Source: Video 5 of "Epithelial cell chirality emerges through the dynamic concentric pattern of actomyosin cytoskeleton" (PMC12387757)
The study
The authors culture singly isolated Caco-2 cells, a human epithelial line from colorectal adenocarcinoma, and ask whether and how single cells show left-right (chiral) behaviour, and what part the cytoskeleton plays in it. They combine live imaging, inhibitors, protein depletion and a physical model.

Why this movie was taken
To follow actin filaments in 3D over time, with better resolution along z than conventional confocal microscopy. One living cell expressing Lifeact-mEmerald (labels F-actin, shown in grey), on a collagen-coated coverslip, is imaged by lattice light-sheet microscopy. The caption names no drug; the text uses the movie for the untreated or DMSO control condition. Three panels show the same cell at different heights: left z = 0 (the plane closest to the substrate), middle z = 0.5 µm, right z = 1.0 µm. The printed clock runs from 0.00 to 24.43 min; the file has 60 frames, so about 25 s apart if evenly spaced (the methods give a 14.8 s acquisition interval). Scale bar 10 µm in each panel.

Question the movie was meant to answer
How do actin filaments at different heights and positions in the cell behave over time, and do they move?

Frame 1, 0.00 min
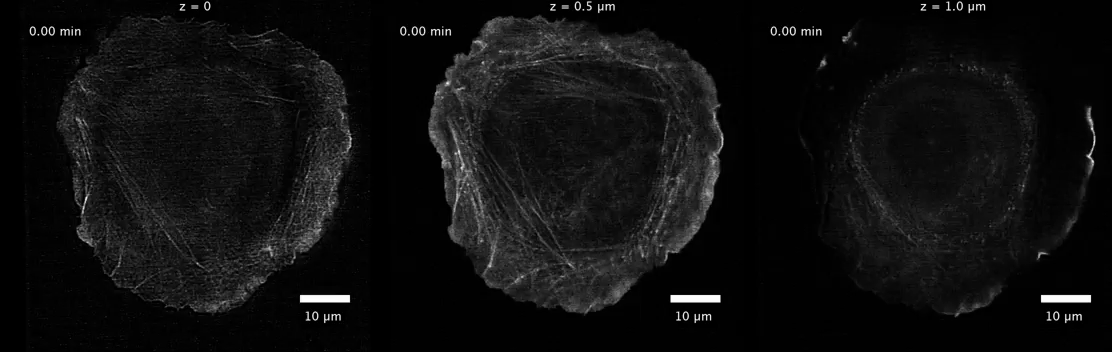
A single Caco-2 cell, with no neighbours to pull on, has spread on collagen and built its actin cytoskeleton in layers. In such cells, actin polymerises at the edge, adhesions couple filaments to the collagen, and myosin II pulls on bundles to generate tension and inward flow. Any consistent sideways bias in these movements could make the cell chiral, so the experiment asks which filaments move, at what height and in which direction.

Here the cell is roughly 55 µm across and broadly rounded, without a single obvious leading edge. Lifeact shows a thin peripheral lamella with fine actin meshwork. At 0.5 µm, long straight bundles frame the darker centre, some running along its margin and others cutting across as chords. Their straightness suggests tension, and those ending near the edge are probably anchored at adhesions, though neither myosin nor adhesions are labelled. Some of these bundles also appear at z = 0, so they lie close to the substrate. At 1.0 µm, the lamella has largely dropped out, leaving a ring of actin puncta around the thicker cell body, while a bright strip along one edge is probably a lifted ruffle. One frame cannot reveal motion; it provides the starting arrangement.

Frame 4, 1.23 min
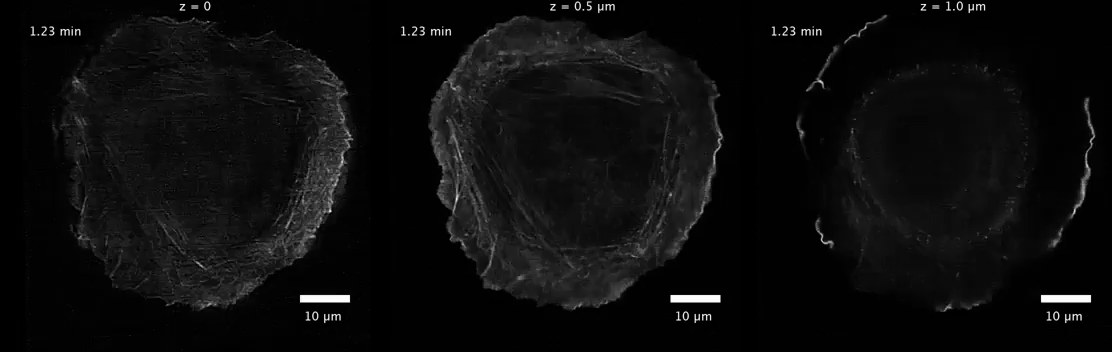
The cell's free edge is remodelling within tens of seconds, while its long bundles hold their positions. At 1.0 µm, the single bright actin strip has become several: one along the right edge broke up and re-formed, another lengthened along the opposite upper margin, and one at the bottom appeared and shrank to a remnant. This turnover supports the earlier reading of ruffles. Local bursts of branched actin assembly, probably Arp2/3-driven, would lift the membrane where it is not held to collagen. The outline barely advances, so the cell is not yet committing to a direction.

The oblique bundles at 0.5 µm keep nearly the same ends and angles, consistent with anchorage and sustained tension. Any inward or sideways drift is too small to establish over 1.23 min. The innermost chords fade, but Lifeact dims across much of this plane, so a display or focus change could explain it as well as disassembly.

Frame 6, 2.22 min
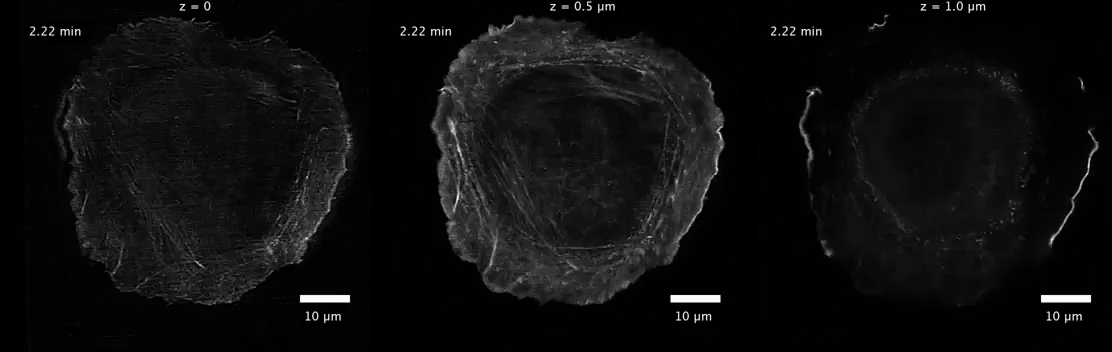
The cell's edge alternates between spreading flat and lifting, so ruffling produces little net advance. On the right flank, a small lobe of lamella pushed out at 0.5 µm while the actin strip above it broke. Within about 30 s the lobe had drawn back and a straight strip spanned the gap at 1.0 µm. Probably new branched actin extends the membrane, and where adhesion does not hold it, it retracts or folds up. Elsewhere the upper-left ruffle shrank to a fragment, another lengthened along the left flank, and the bottom one vanished, so these bursts look local and uncoordinated.

The peripheral bundle on the left keeps both ends in place while its upper end brightens, consistent with anchorage; reinforcement there is possible. The inner oblique chords are clear again, so their earlier fading was not lasting disassembly. Lifeact brightens at 0.5 µm as it dims at z = 0, suggesting a slight focus shift. No consistent sideways drift of bundles is evident yet.

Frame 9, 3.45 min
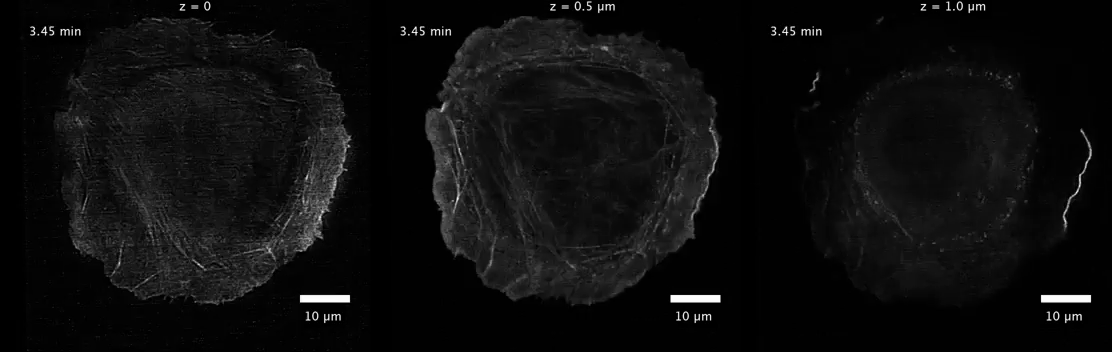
The left flank switches from ruffling to flat spreading. The long actin strip at 1.0 µm breaks into short fragments, while at 0.5 µm the lamella beside it moves out by roughly 2 µm, mostly between 2.47 and 2.96 min, and then holds. A broad lobe also becomes visible at z = 0 by 3.45 min, so the sheet probably lowered towards the collagen while branched actin extended its edge; unfolding of the ruffle could account for some of the gain. The opposite ruffle shortens and bends but persists, reinforcing the view that each stretch of edge behaves independently.

Behind the new lobe, the peripheral bundle keeps both ends in place, so the edge advances without carrying it along, as expected if it is anchored. Its upper end dims again, so the earlier brightening was not lasting reinforcement. The inner oblique chords change in relative brightness and spacing but still converge on nearly the same lower end; coherent sideways drift remains unresolved.

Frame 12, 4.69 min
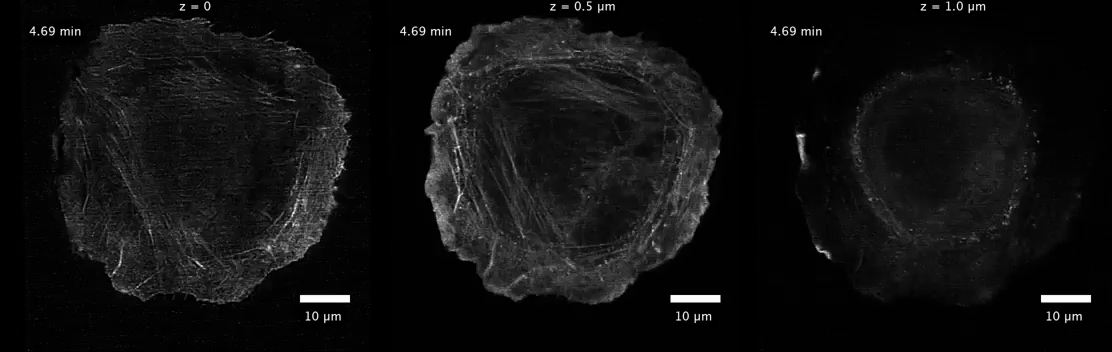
The cell's ruffling has swapped flanks: the right ruffle collapses as the left flank starts lifting again. At 1.0 µm, the right strip still spans its flank at 3.70 min, splits by 4.19 and is gone by 4.69, while left-side strips return at 4.19, one becoming short and thick. The middle of the left flank advances by 1–1.7 µm at 0.5 µm, but the newly spread lobe just above it becomes notched and has thinned to a patch at z = 0, so its rim has probably peeled off the collagen. Its gain is therefore provisional, as expected if new adhesions there are weak.

The oblique chords now resolve as a fan of straight bundles, and a mottled meshwork appears inside the cell's lower right from 4.19 min. Actin may be assembling there, but the perinuclear puncta also sharpen at 0.5 µm and that plane brightens, so a small focus or display shift could contribute. The forked peripheral bundle and the chords' lower ends stay put, supporting anchorage. In the ring around the cell body at 1.0 µm, by contrast, puncta that can be followed over this and the previous interval drift mainly clockwise in this view, at about 0.3 µm/min, so a sideways bias shows higher up, above anchored bundles.

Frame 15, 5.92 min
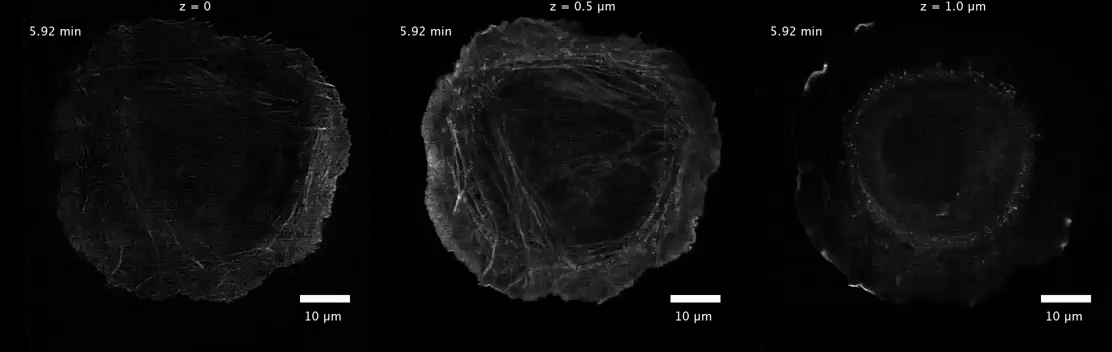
The left flank lowers and spreads again, so the gain I called provisional has held. Its thick actin strip at 1.0 µm shrinks by 4.94 min and is gone by 5.43, while the notched edge at 0.5 µm becomes a smooth, convex lamella. At z = 0 this lamella shows as a continuous sheet by 5.43 min, suggesting renewed contact with the collagen; its fading at 5.92 accompanies a wider dimming of that plane, so it need not mean detachment.

Ruffling shifts to neighbouring edge. The upper-left strip lengthens until 5.43 min, then breaks into two, as small strips appear on the right and, by 5.92, at the bottom. Actin assembly probably stays local and short-lived.

Near the substrate, the short bright segment at the lower end of an oblique chord stays in place, strengthening the case for anchorage. The interior meshwork changes pattern into sparse strands, but sideways flow cannot be read from it.

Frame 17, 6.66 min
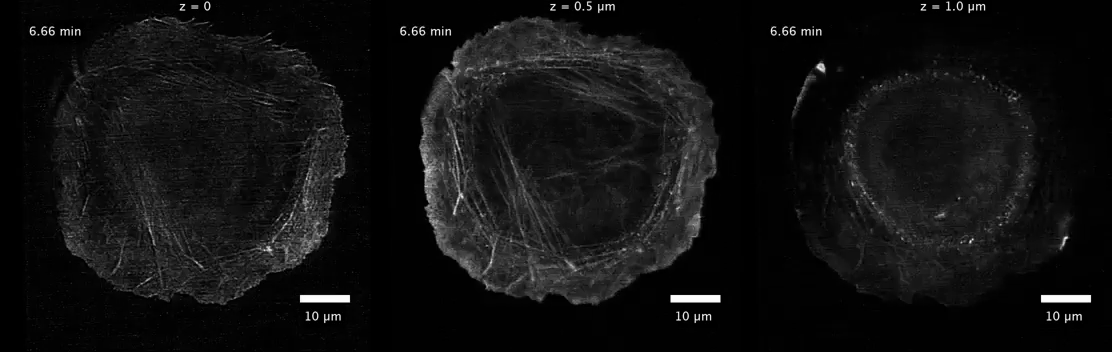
The cell keeps its bundle network anchored while ruffling shifts along the edge. At z = 0, the junction where two peripheral bundles meet at the lower right becomes a compact, bright node without moving. Noise rises across this plane, so the display has probably been rescaled, but the node also gains on the bundles beside it. Actin is probably concentrating where tension from both bundles converges, perhaps at an adhesion. The oblique chords reappear in this plane by 6.17 min with their lower ends unmoved, so they probably persisted through the dimming rather than reassembling.

At 1.0 µm, the bottom ruffle shrinks to a spot by 6.17 min and is gone by 6.66, while the upper-left fragments give way to a long strip with a bright upper tip. The lower-left lamella advances by nearly 1 µm at 0.5 µm, whereas the right edge stays within about 0.7 µm of where it was, so spreading is one-sided. Interior strands shift in pattern, but no shared direction emerges.

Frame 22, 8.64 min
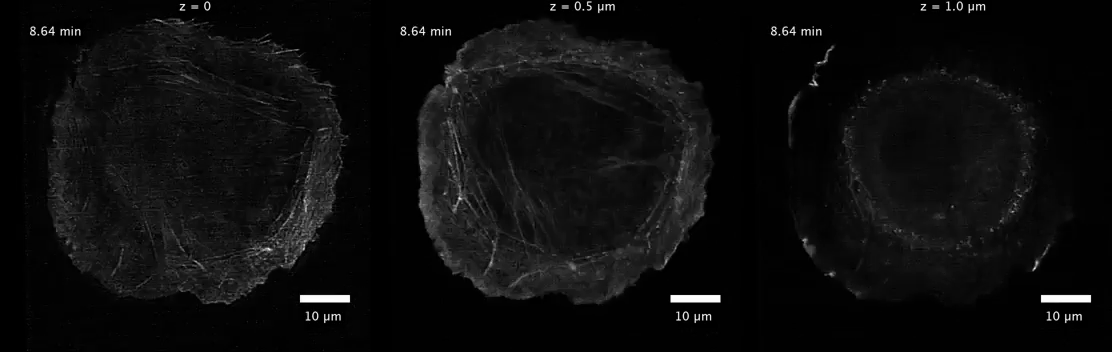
The cell's oblique bundles look fainter, but their ends and course hold, so loss of filaments is not shown. At 0.5 µm the fan thins from about 7.90 min and by 8.64 has lost roughly 40% of its contrast; the upper chords fade as much, the left peripheral bundle by about a quarter, and the whole plane dims by nearly a third. Most of the change is therefore shared. The extra loss from the interior bundles could mean fewer filaments or a slight change in the height of bundles that are probably held only at their ends. Short segments at the fan's lower ends persist at z = 0, where the upper chords and right-flank bundles stay clear, consistent with continued anchorage. The fan shows no clear sideways sweep.

The lower-left edge advances by about 1 µm and becomes smoother, even as a ruffle extends down that flank at 1.0 µm by 7.40 min. Lifting and spreading can therefore coexist there. The right ruffle lengthens until 7.90, then breaks up. The lower-right node has lost its prominence, so its brightening was not lasting reinforcement.

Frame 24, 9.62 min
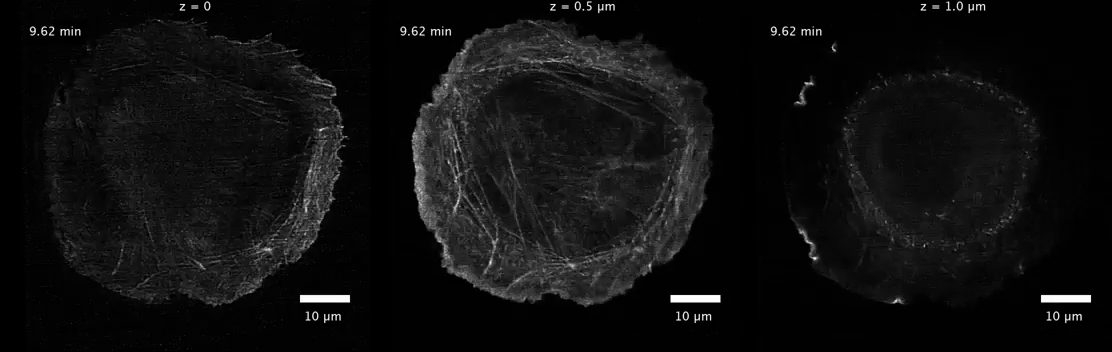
The cell's oblique bundles have survived: the fan is distinct again at 0.5 µm by 9.62 min, with nearly the same tilt and lower ends. As the upper chords and left lamella fade at z = 0, they strengthen at 0.5 µm, so a small change in height relative to the imaging planes probably explains much of the fading and return. The bright node at the fan's lower end and the short segment to its left stay in place, again favouring anchorage. Individual strands cross differently, but no shared sideways sweep of the fan is resolved.

The left lamella advances by about 1 µm, gaining Lifeact along its rim, while the strip beside it at 1.0 µm breaks down to fragments. Probably branched actin extends the sheet as the ruffle unfolds or disassembles. Farther down that flank the ruffle thickens, while the right one shrinks to a spot and disappears, so protrusion remains locally controlled.

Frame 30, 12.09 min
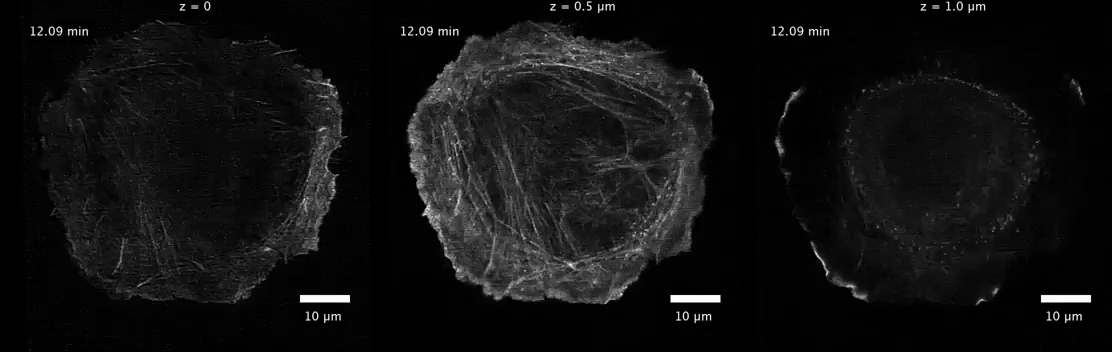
The cell is lifting actin along most of its left flank at once, showing more coordination there than the short ruffles seen earlier. At 1.0 µm, separate strips lengthen and largely join by 11.10 min, then divide into an upper arc and a lower band by 12.09. The edge advances little meanwhile, so much of the new actin probably raises membrane rather than extending the cell. On the opposite flank, the edge draws back by about 1 µm and becomes notched, while a small ruffle appears above it from 11.10 min.

The puncta ring around the cell body turns slowly clockwise in this view: puncta followed from frame to frame drift at about 0.15 µm/min. Nearer the substrate, the bright node beside the fan and the main chord's lower end hold steady, and spots at z = 0 show almost no sideways drift, so the ring moves over an anchored base rather than the whole cell turning. At 0.5 µm, peripheral bundles above the interior move inward at 0.2–0.3 µm/min, probably pulled by myosin II. The oblique fan gains resolvable strands, through assembly, local tilt or contrast. Opposite it, strands gather into a branching network with one transverse strand now distinct.

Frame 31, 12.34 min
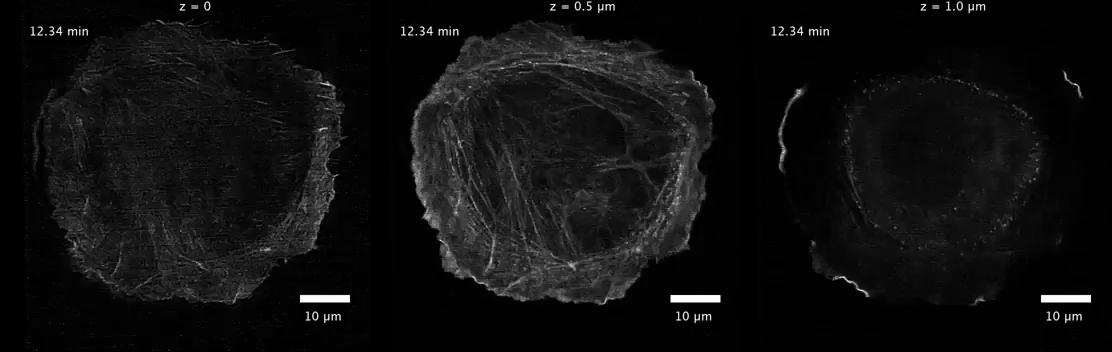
The left flank's lifting separates again into two local events, weakening my suggestion of coordination along that side. At 1.0 µm, the upper ruffle becomes a smooth, nearly continuous arc, while the lower band loses most of its upper stretch and keeps only a short, bright strip near the bottom. Membrane there has probably folded down or lost actin, since 15 s is enough for either. A small ruffle on the opposite flank lengthens slightly. The faint matching arc at z = 0 is probably light from the upper ruffle rather than new contact with collagen.

The oblique bundles keep their positions and tilt, so no sideways movement is resolved over this interval. The left lamella dims at 0.5 µm as its meshwork strengthens at z = 0, consistent with a small height shift. However, fine strands also appear at 1.0 µm beside the left of the cell body, so some bundles there may rise locally.

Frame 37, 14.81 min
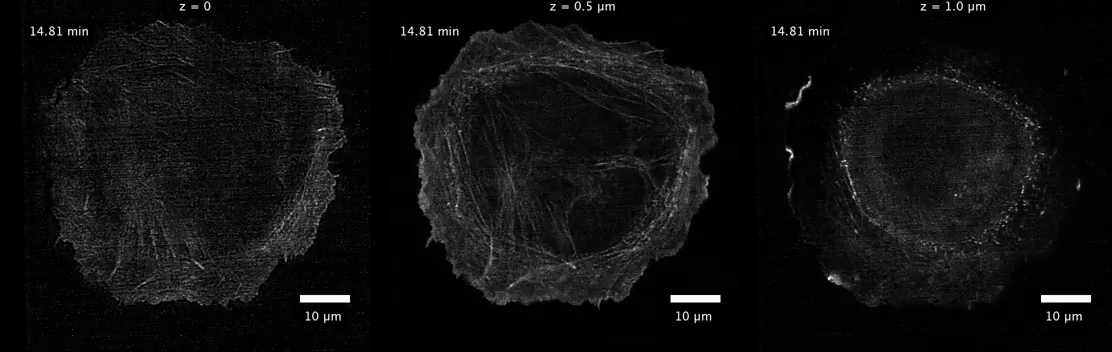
The cell's oblique bundles are gathering in the middle, the clearest change in their geometry so far. At 0.5 µm, roughly parallel chords give way from 13.32 min to strands that cross and crowd at a mid-length focus, distinct by 14.56 and still present at 14.81 despite added noise. Their lower ends stay splayed near the substrate, and the bright node and the short thick segment beside it hold position. Myosin II may be drawing the free middles together while adhesions hold the ends, though crosslinking or new filaments could also do this. It looks like local convergence, with no sideways sweep of the whole fan. Higher up, at 1.0 µm, the puncta ring keeps drifting clockwise in this view at about 0.17 µm/min, so the two levels move differently.

The left-flank ruffles join into an almost continuous strip by 13.32 min, so my last note discounted coordination too soon. The strip breaks within 15 s and is down to fragments by 14.56. The lower-left edge becomes jagged and keeps a thin spike from 14.06, perhaps a filopodium or a retraction fibre.

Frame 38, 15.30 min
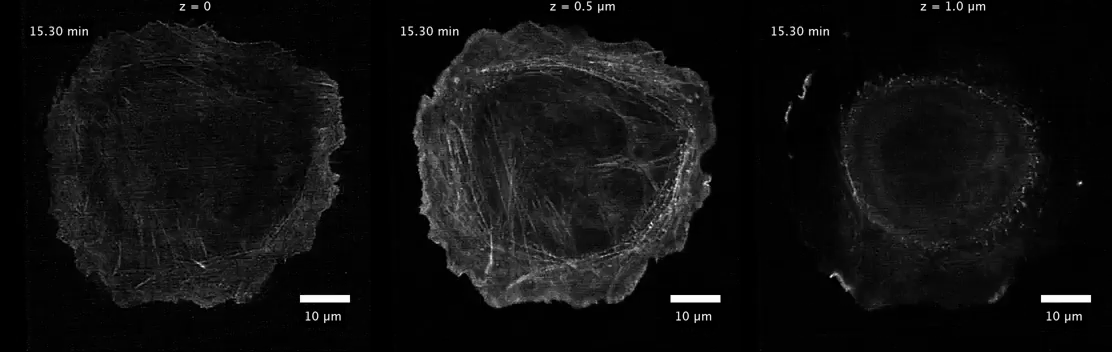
The cell holds its gathered bundles in place rather than drawing them tighter. At 0.5 µm the mid-length focus sits where it was, and with less noise it resolves as two or more straight bundles crossing in a narrow X, with splayed lower ends. That tempers my contraction reading: some of the crowding may be bundles overlapping, though crosslinking there remains possible. The short thick segment and the node at the lower margin stay put. The node dims at 0.5 µm but remains bright at z = 0, so a small height shift is likelier than loss of anchorage. The fan shows no sideways sweep.

On the opposite side of the interior, strands form a clearer branching network joined to the peripheral bundle, perhaps helped by the cleaner image.

At 1.0 µm, the left-flank ruffles shrink to fragments, while the lower-left one lengthens and a small one appears at the lower right. The lower-left spike is gone and the edge there draws back slightly, so the spike was short-lived.

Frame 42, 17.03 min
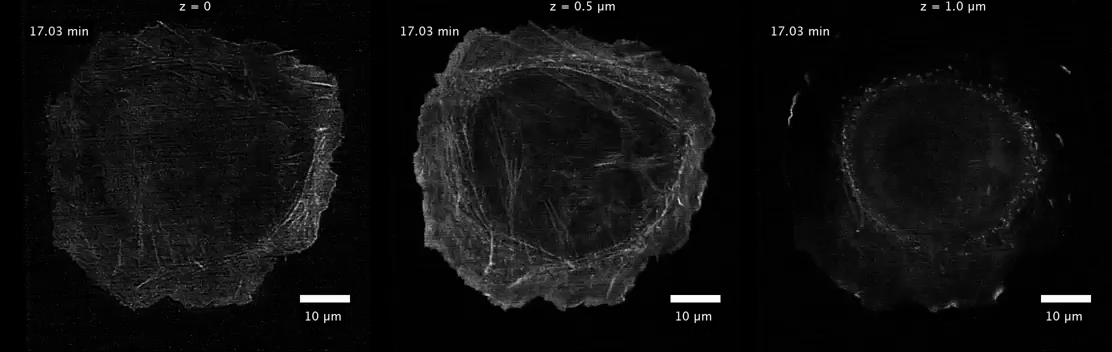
The cell keeps its fan gathered and anchored while actin along its edge turns over. At 0.5 µm the mid-length focus stays put, but by 17.03 min fewer strands run through it, leaving a narrow, splayed bundle beside shorter chords nearer the lower margin. Dimming of the plane contributes, so filament loss is uncertain. The focus has now lasted over 2 min, which favours a real association, perhaps crosslinking, over chance overlap. The node and thick segment hold position, though the node dims, and the fan shows no sideways sweep.

The opposite network keeps its star-shaped junction, clearest at 16.04–16.53 min; by 17.03 its oblique arms are dim and the transverse strands stand out, perhaps because the plane dims too. The right-flank bundles strengthen at z = 0 as that side's puncta weaken at 0.5 µm, consistent with local lowering or tilt.

At 1.0 µm, the lower-left ruffle breaks into remnants as the edge there smooths at 0.5 µm, probably by flattening. An upper-left arc grows by 16.53, then shrinks to a left-flank strip by 17.03; the lower-right ruffle persists.

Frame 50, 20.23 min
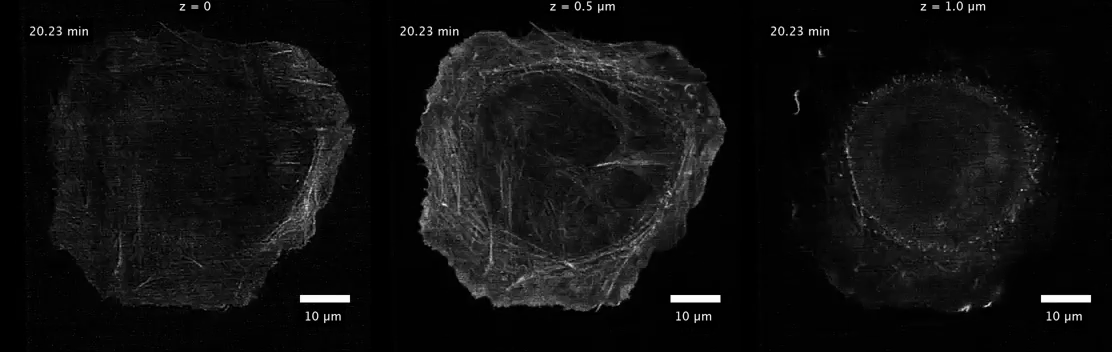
The cell undoes the gathering of its fan, so the association there was reversible. At 0.5 µm the V-shaped focus loosens from about 18.26 min, and by 19.74–20.23 the strands run as near-parallel, steeper bundles, while the shorter chords beside them fade into meshwork. This tempers my case for durable crosslinking: crosslinks or tension may have been released, or crossing filaments replaced. The node and thick segment barely shift. Above them, at 1.0 µm, the puncta ring drifts clockwise in this view at about 0.18 µm/min, with roughly three-quarters of followed puncta moving that way.

The cell also starts to pull in the middle of its left flank, which held its position until about 18.3 min and is 2 µm back by 20.23. The long arms of the peripheral bundle there fade as many finer strands fill the lamella, perhaps through splitting, new assembly or a height change.

The upper right flank advances about 2 µm, visible at z = 0 too, as its ruffles disappear, again consistent with spreading after flattening, while the edge just below draws back by 1–1.5 µm. Elsewhere ruffles largely vanish by 19.00 min, then re-form on the left flank and at the bottom.

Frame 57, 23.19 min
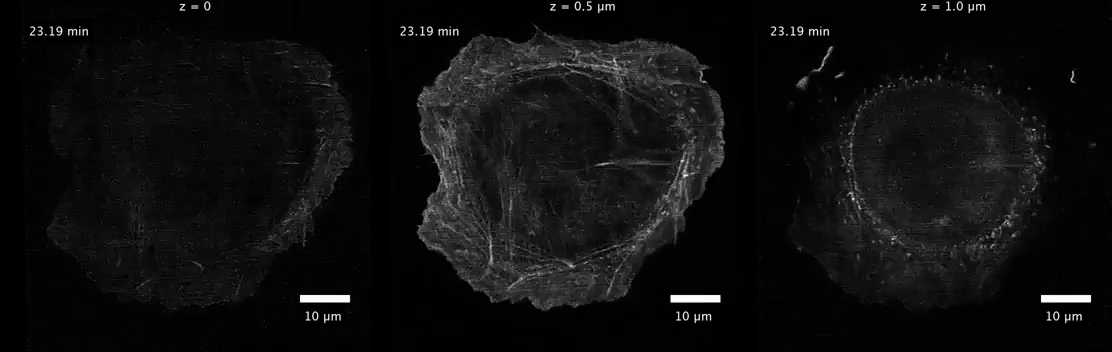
The cell keeps pulling in the middle of its left flank, giving up ground I had described as held, while the lamella below gains about 1 µm and that above it stays out. At 0.5 µm the edge draws back by a further 2.4 µm, fastest until about 21.5 min and still creeping inward at 23.19, leaving a smooth concavity. The loose strands behind it compact into a narrower, curved band beside the new edge, and the forked stem's arms become clear again, so the loosening in my last note was temporary. A curved edge between two holding lobes suggests contractile tension, probably from myosin II, pulling on membrane whose adhesions have weakened between stronger sites. Reduced actin assembly there could also contribute.

The stem's lower end and the opposite transverse bundle's tip stay put, so the retraction is local, not rotation of the network near the substrate. The puncta ring at 1.0 µm nevertheless goes on drifting clockwise in this view, at about 0.15 µm/min. By 23.19 min, z = 0 dims as lamella and strands appear at 1.0 µm, suggesting a height shift. Ruffles still form and break independently: an upper-right arc peaks at 22.21 and an upper-left one at 22.70, as the bottom ruffle disappears.

